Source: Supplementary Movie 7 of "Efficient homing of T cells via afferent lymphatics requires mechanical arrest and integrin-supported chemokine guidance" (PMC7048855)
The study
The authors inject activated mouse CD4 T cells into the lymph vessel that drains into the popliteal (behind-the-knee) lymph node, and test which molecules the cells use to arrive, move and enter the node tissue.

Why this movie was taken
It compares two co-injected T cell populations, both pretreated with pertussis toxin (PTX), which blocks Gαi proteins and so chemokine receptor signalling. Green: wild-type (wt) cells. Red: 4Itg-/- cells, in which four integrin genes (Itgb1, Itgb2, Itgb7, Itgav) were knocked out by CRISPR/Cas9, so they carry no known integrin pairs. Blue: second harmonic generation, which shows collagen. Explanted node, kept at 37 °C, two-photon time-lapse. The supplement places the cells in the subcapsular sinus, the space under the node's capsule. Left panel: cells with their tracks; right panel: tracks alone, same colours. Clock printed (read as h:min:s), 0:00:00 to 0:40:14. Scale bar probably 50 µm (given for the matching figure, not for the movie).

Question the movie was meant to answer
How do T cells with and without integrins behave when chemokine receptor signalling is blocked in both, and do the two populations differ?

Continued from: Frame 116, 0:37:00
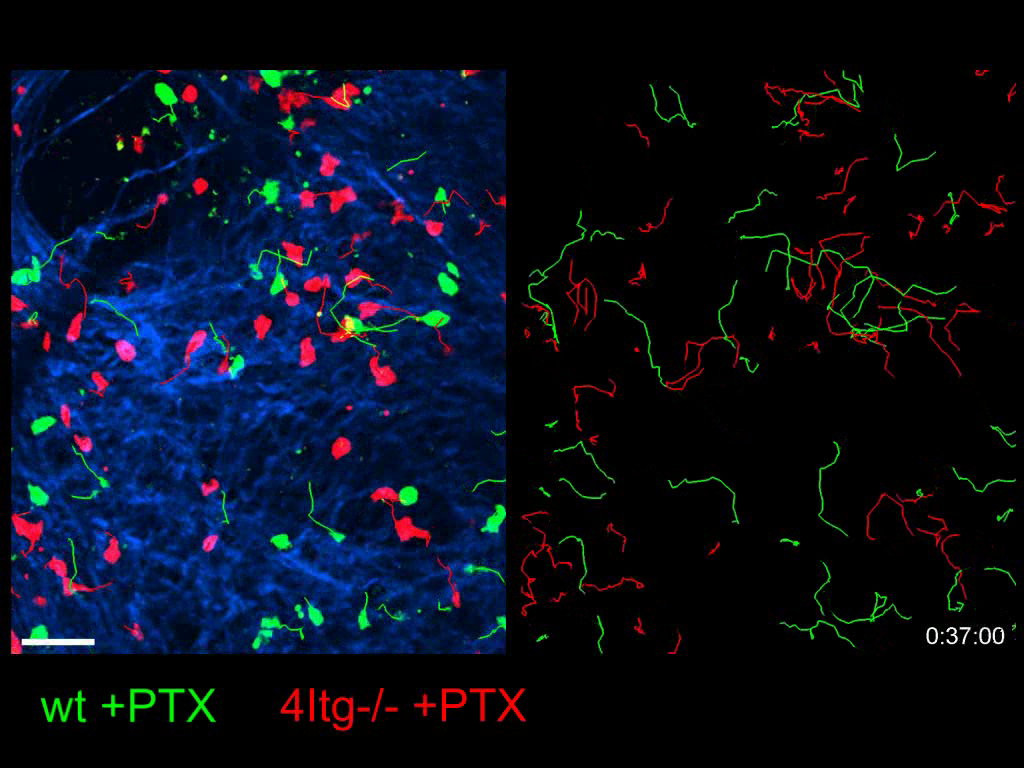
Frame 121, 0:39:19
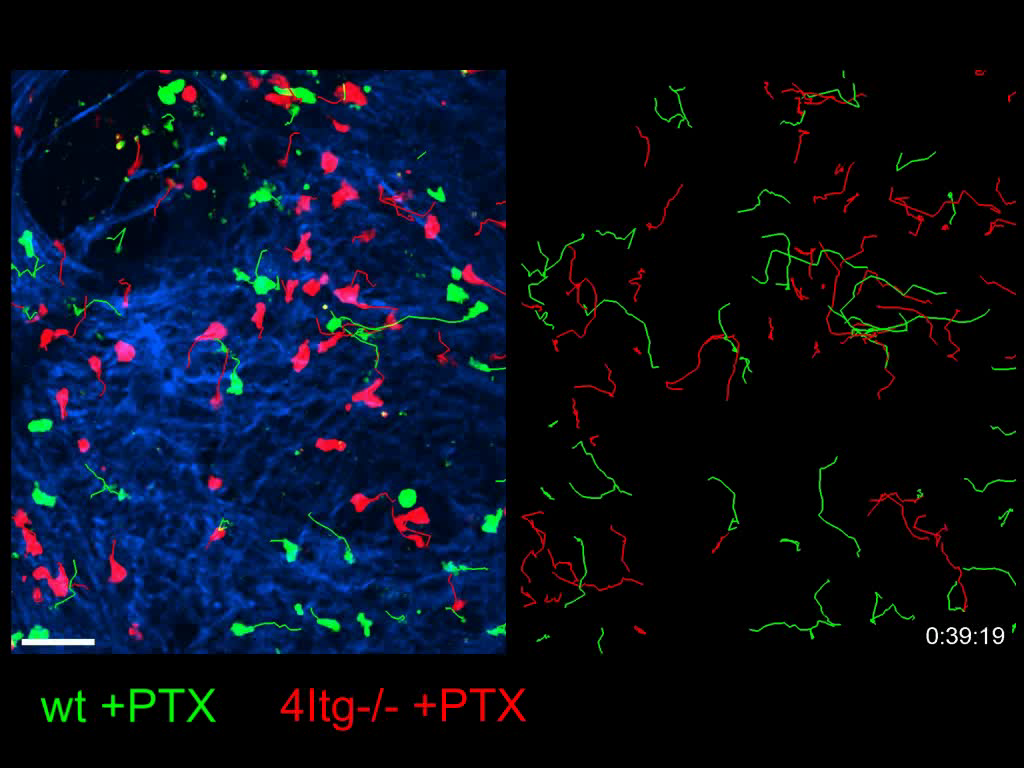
T cells of both genotypes keep crawling almost to the end of the movie, so about 39 minutes under PTX has not visibly stopped their cycles of repolarisation. The wild-type cell that left its stretched partner carries on for roughly 28 µm and stops near other wild-type cells and knockouts. The partner's overlap with the knockouts resolves into separate bodies, so it was probably depth projection or a passing touch.

Integrin-free cells keep pace. One 4Itg-/- cell slips out from beneath a slow wild-type neighbour and covers about 20–25 µm. Another advances nearly 20 µm and spreads into a forked front, perhaps two protrusions competing to set its next heading. A rounded knockout elongates with little displacement, so changing shape need not produce travel. A knockout mass bends into a hook, which could be one folded cell or two overlapping ones.

Near the upper edge, a wild-type cell stretches in among knockouts, while a round wild-type cell beside the hooked knockouts stays parked. The populations still overlap, with no obvious integrin requirement for this residual motility; small differences in speed or motile fraction cannot be judged from single runs.

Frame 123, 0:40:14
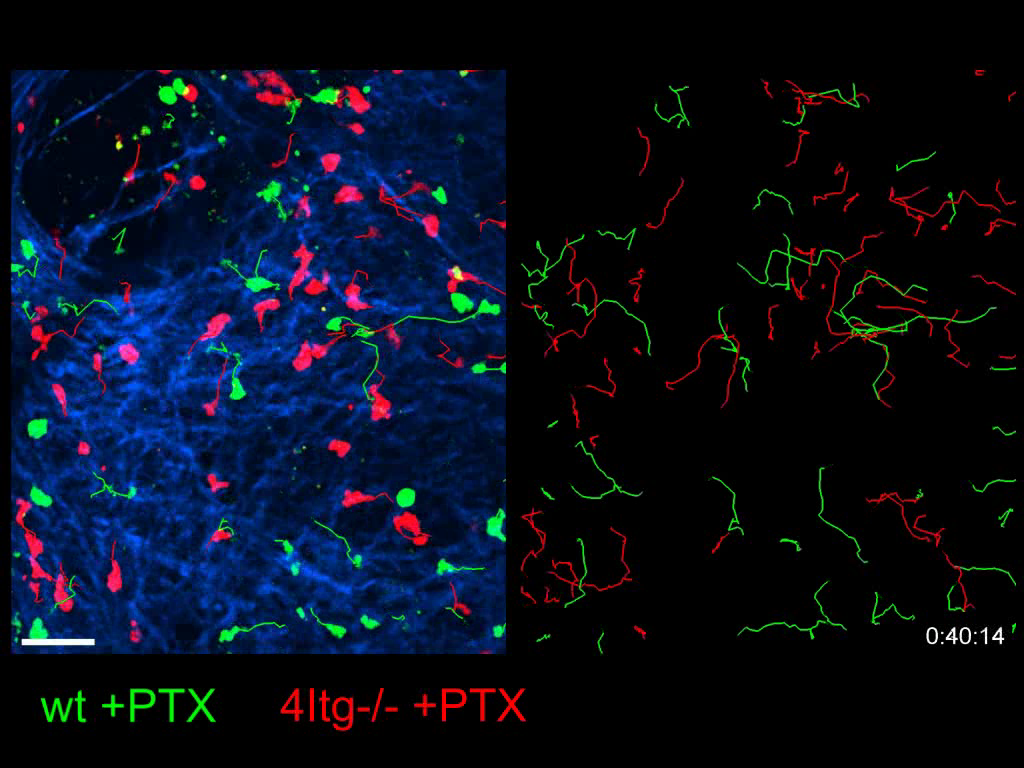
T cells of both genotypes end the movie still reshaping and crawling, though under a minute allows only short advances. The 4Itg-/- cell with the forked front draws its lobes into one body that shifts about 10 µm, as expected if one of two competing protrusions gave way. Another knockout grows lobes without travelling, and the hooked knockout mass now looks like two bodies lying side by side near the still-parked wild-type cell.

Near the upper edge, the wild-type cell stretched among knockouts gathers at one end, moving roughly 16–20 µm, so contact there did not hold it. A second wild-type body thins into two lobes, either one narrow-waisted cell or two cells separating.

Over 40 minutes, both populations kept polarity, turning and overlapping reach, with neither sorting nor a lasting common heading. Wild-type cells averaged about 6 µm per minute and knockouts about 5, a small lead that individual variation nearly hides; knockouts were somewhat more often still. Residual motility without Gαi signalling therefore needs no integrins, probably relying on actin flow under confinement. In the study's companion movie without PTX, from another node, the wild-type lead is clearer (about 6.6 against 4.9 µm per minute), so blocking Gαi may remove part of what integrins add. Entry into the node tissue is not resolved.

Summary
Activated T cells that reach the subcapsular sinus must crawl along it and cross its floor to enter the node. Chemokine receptors normally guide this through Gαi, and integrins can grip the surroundings. Here PTX blocks Gαi in all cells, and the knockouts also lack integrins.

Both populations start intermixed beside the collagen (0:00:00) and crawl by 0:02:19, often with a broad front and narrow rear. They move in short runs, up to about 30 µm in two minutes if the bar is 50 µm, then pause, turn or reverse. Wild-type cells often make the longer runs, but knockouts match them at 0:11:34, 0:15:16, 0:19:25 and 0:35:37. Mixed and same-genotype contacts form and dissolve. At 0:40:14 both populations remain mixed and many cells still crawl. The collagen shifts by only about 3 µm in 40 minutes and each population's movements almost cancel out, which argues for self-propulsion over flow or drift. Actin flow under confinement is probably the motor, but the movie does not show it.

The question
With chemokine receptor signalling blocked, T cells of both genotypes crawl actively, turn repeatedly and share no lasting heading. Integrins are therefore not required for this residual motility. In other work PTX slows T cells inside nodes by 40–50% yet does not stop them (PMC4865483), which fits.

The populations differ only slightly. Wild-type cells average about 6 µm per minute and knockouts about 5, a gap that cannot be told from chance here. Over 1 min 51 s wild-type cells travel about 9 µm on average and knockouts about 7. Knockouts stay within 4 µm somewhat more often (38% against 30% of such windows), but these gaps are not significant when only the longer tracks are compared. Best single views are 0:11:34 and 0:19:25 (long runs by both genotypes) and 0:40:14 (both still active). This is one node, the tracking is automatic, and PTX completeness is unverified. With no depth view, entry into the node cannot be judged; the study's side-view movie of PTX-treated wild-type cells shows most of them staying under the capsule.

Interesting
First, blocking Gαi may narrow the gap between the genotypes. In the companion movie without PTX, wild-type cells clearly outpace knockouts (about 6.6 against 4.9 µm per minute); here wild-type cells are slower while knockouts are unchanged. Part of what integrins add may need chemokine signalling to switch it on. Confidence is low to moderate, because the two movies show different nodes and the change in the gap is borderline. Putting all four populations into one node would test it.

Second, crawling is intermittent in both genotypes: parked cells restart (0:09:43, 0:35:37), yet a neighbouring wild-type cell and knockout by the collagen-poor area each stay within about 5 µm for the whole 40 minutes. PTX-treated T cells in inflamed lung also keep an intermittent pattern (PMC5647329), so pausing may be built into the motor. I am confident of the pauses; whether the parked pair is trapped or unhealthy is open. Viability and actin reporters would test it.

Third, a knockout with a forked front resolves it (0:39:19 to 0:40:14), and a branched wild-type cell makes a U-turn (0:25:26). Competing protrusions may set direction without Gαi. This is tentative; actin and myosin reporters with Arp2/3 or ROCK inhibition would test it. Lysophosphatidic acid, thought to support motility that does not depend on Gαi or on the integrin LFA-1 inside nodes (PMC4865483), is a candidate drive to block.

